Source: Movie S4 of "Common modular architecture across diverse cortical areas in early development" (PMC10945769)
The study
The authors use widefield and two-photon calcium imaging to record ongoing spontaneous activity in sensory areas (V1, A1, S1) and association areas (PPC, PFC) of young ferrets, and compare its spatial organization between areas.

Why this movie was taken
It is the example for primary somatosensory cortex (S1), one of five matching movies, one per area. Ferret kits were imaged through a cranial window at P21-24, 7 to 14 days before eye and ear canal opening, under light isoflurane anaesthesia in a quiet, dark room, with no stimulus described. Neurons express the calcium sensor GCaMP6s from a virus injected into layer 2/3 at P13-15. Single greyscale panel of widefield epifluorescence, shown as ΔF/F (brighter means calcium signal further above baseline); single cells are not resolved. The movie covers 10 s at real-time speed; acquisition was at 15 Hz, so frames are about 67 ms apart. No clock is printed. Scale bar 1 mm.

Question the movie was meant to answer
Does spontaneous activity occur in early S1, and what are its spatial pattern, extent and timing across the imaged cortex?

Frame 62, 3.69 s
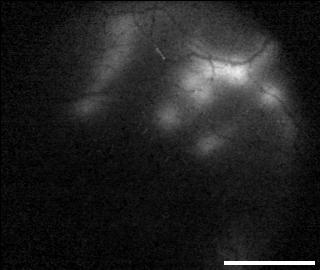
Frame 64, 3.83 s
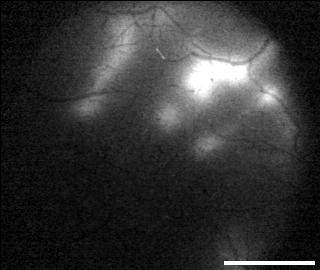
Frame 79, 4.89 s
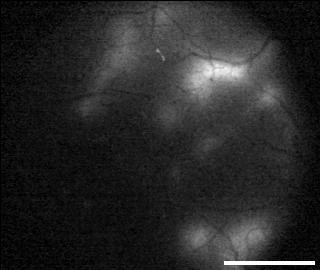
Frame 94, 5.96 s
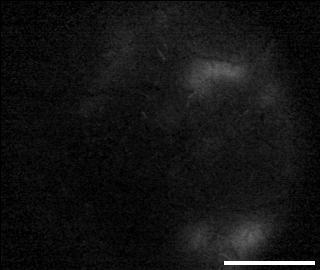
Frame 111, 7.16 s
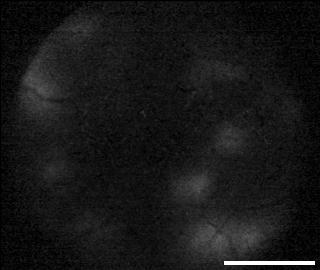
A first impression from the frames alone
Successive events may use interleaved mosaics: the last event's patches fall in the gaps of the first burst's mosaic. The frames show the 3.69-4.26 s patches and the 7.52-7.94 s patches sharing the same cortex but largely not the same spots. By eye, the brightest late interior patch sits about 0.2 mm from the nearest early patch. The late patch near the lobe is displaced about 0.25-0.3 mm from the lobe centre, and the late patch at the core covers only its outer end. The weak patch at 0.85 s falls about midway between the later lobe and its neighbouring early patch. These offsets are near half the early patch spacing (about 0.4-0.5 mm). The notes describe partial reuse but not a systematic offset. Inference: S1 at this age may switch between complementary or phase-shifted modular states, as expected from local excitation with lateral inhibition, so the patches would not be fixed columns. Alternatively, tissue that fired strongly stays depressed for about 3 s and later activity fills the spared gaps.

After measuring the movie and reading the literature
Later burst differs, but does not fill gaps
In one young ferret's touch cortex, two bursts of activity about 3.3 seconds apart lit up mostly different patches, but the second burst's patches sat no more neatly in the gaps of the first than chance would place them, and six other sites in the same movie fired again at nearly the same spots.

The first reader saw that the bursts at about 3.7 s and 7.5 s light the same cortex at different spots, and proposed that the second fills the gaps of the first. The deciding test, a long S1 recording sorted by interval, cannot be run here: there is one movie, one pair of bursts and three or four late patches.

The displacement is real. Patches stand well above background, vessels stay still to 0.2 pixel, and I used frames before the display clips. The four late patches lie 0.12, 0.25, 0.36 and 0.40 mm from the nearest early patch, close to the reader's estimates.

The interleave is not supported. Gap-filling should make the two maps less alike than randomly slid copies. Instead they correlate at +0.07 to +0.09, ordinary among shifted maps; +0.10 to +0.11 after correcting for the fading first burst; and about zero with the window edge removed. Distances match random placement (P = 0.64). Two of four late patches lie on raised early signal. The test can see interleaving: four planted gap patches fall in the lowest 4%, although three reach only the lowest 10-13%. With so few patches, unrelated patterns give such offsets readily.

Elsewhere, six of six tested sites are reused: four of the opening event and two bottom patches active about 2.3 s earlier recur within 0.14 mm, nearer than chance, and this survives removal of the window edge. That speaks against general depression and wholly free patch positions. Against complete reuse, only one of eight first-burst sites has a late peak within 0.15 mm, so local or amplitude-dependent depression there remains possible.

In other movies, three of ten V1 pairs and three of six PFC pairs are less alike than shifted maps, but four V1 pairs and one PFC pair recur. Only two PFC pairs stay low when active patches alone are compared; no A1 pair is low, and PPC offers one uninformative pair. Fading of the previous burst can create false anti-correlation.

The paper already reports that patterns vary between events and that nearby modules belong to different networks, and shows differing S1 events. Later ferret V1 work describes recurring event clusters with negative correlation between them. Variable phase is expected from local excitation with lateral inhibition; neither that mechanism nor depression is tested by this movie. What remains is ordinary: two bursts using different sets of patches.

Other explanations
1. Complementary (anti-phase) states from local excitation and lateral inhibition, about 0.10. For: two offsets of 0.25-0.36 mm; correlations in the paper turn negative beyond about 0.25 mm (Fig. 3D,E); some mutually negative event pairs in V1 and PFC. Against: the S1 pair is at or above zero, not below shifted maps, while a planted 4-patch interleave is detected at the lowest 4%. This mechanism predicts variable phase, not opposite phase in particular. Mechanism untested here.

2. Depression of strongly fired tissue, later activity filling spared gaps, about 0.07. For: lobe, outer lobe and two interior early patches are not re-lit (late band-passed values zero or below). Against: 2 of 2 bottom sites fire again harder about 2.3 s later within 0.1 mm, one late patch sits 0.12 mm from the brightest early site, and V1 events 18 and 52 match at 0.56 after 2.3 s. A local or amplitude-dependent form is not excluded. The S1 temporal autocorrelation plot settles slightly below zero after about 5 s (Fig. S2); that is a whole-frame measure and does not test this.

3. Artefact, about 0.03. Movement 0.2 px and clipped frames avoided. Decay of the preceding burst does leave false negative dips: V1 pair 18-31 moves from -0.18 to +0.09 on correction. The window edge was tested and does not explain reuse.

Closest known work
Nearest: PMC10945769 (opened; source). Same: varied patches between events, nearby modules negatively correlated, several networks per area including S1. Differs: no successive-event gap test. Left as new: only a null result from one event pair.

PMC12160389 (opened, passages): ferret V1 before eye opening; example event sets with high correlation within clusters and negative correlation between clusters, recurring over hours. Differs: V1, faster indicator, not about gap-filling by the next event.

PMC11109213 (opened, passages): uniform optogenetic drive gives diverse modular patterns with fixed wavelength and variable phase, as expected of local excitation with lateral inhibition. Differs: evoked, visual cortex.

PMC11795307 (opened, passages): the same areas at older ages; no successive-event test in the passages seen.

PMC7963484 (not opened): adaptation of spontaneous activity in mouse V1; a lead only.

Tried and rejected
Three filter widths, three regions, early and peak late maps, decay correction, edge erosion of 0-30 px: no early-late correlation in the low tail. Top-pixel overlap and nearest-distance tests: chance. First gap-filling control was placed at region corners and uninformative (-0.03); replaced. Edge effect as cause of reuse: rejected. Movement: 0.2 px. Uncorrected maps gave stronger negative values in V1, several of which weakened on correction or when only active patches were compared; 2 PFC pairs did not weaken fully and remain unexplained. Decay correction is a one-rate extrapolation. Shifted maps are not independent, so percentiles are descriptive.

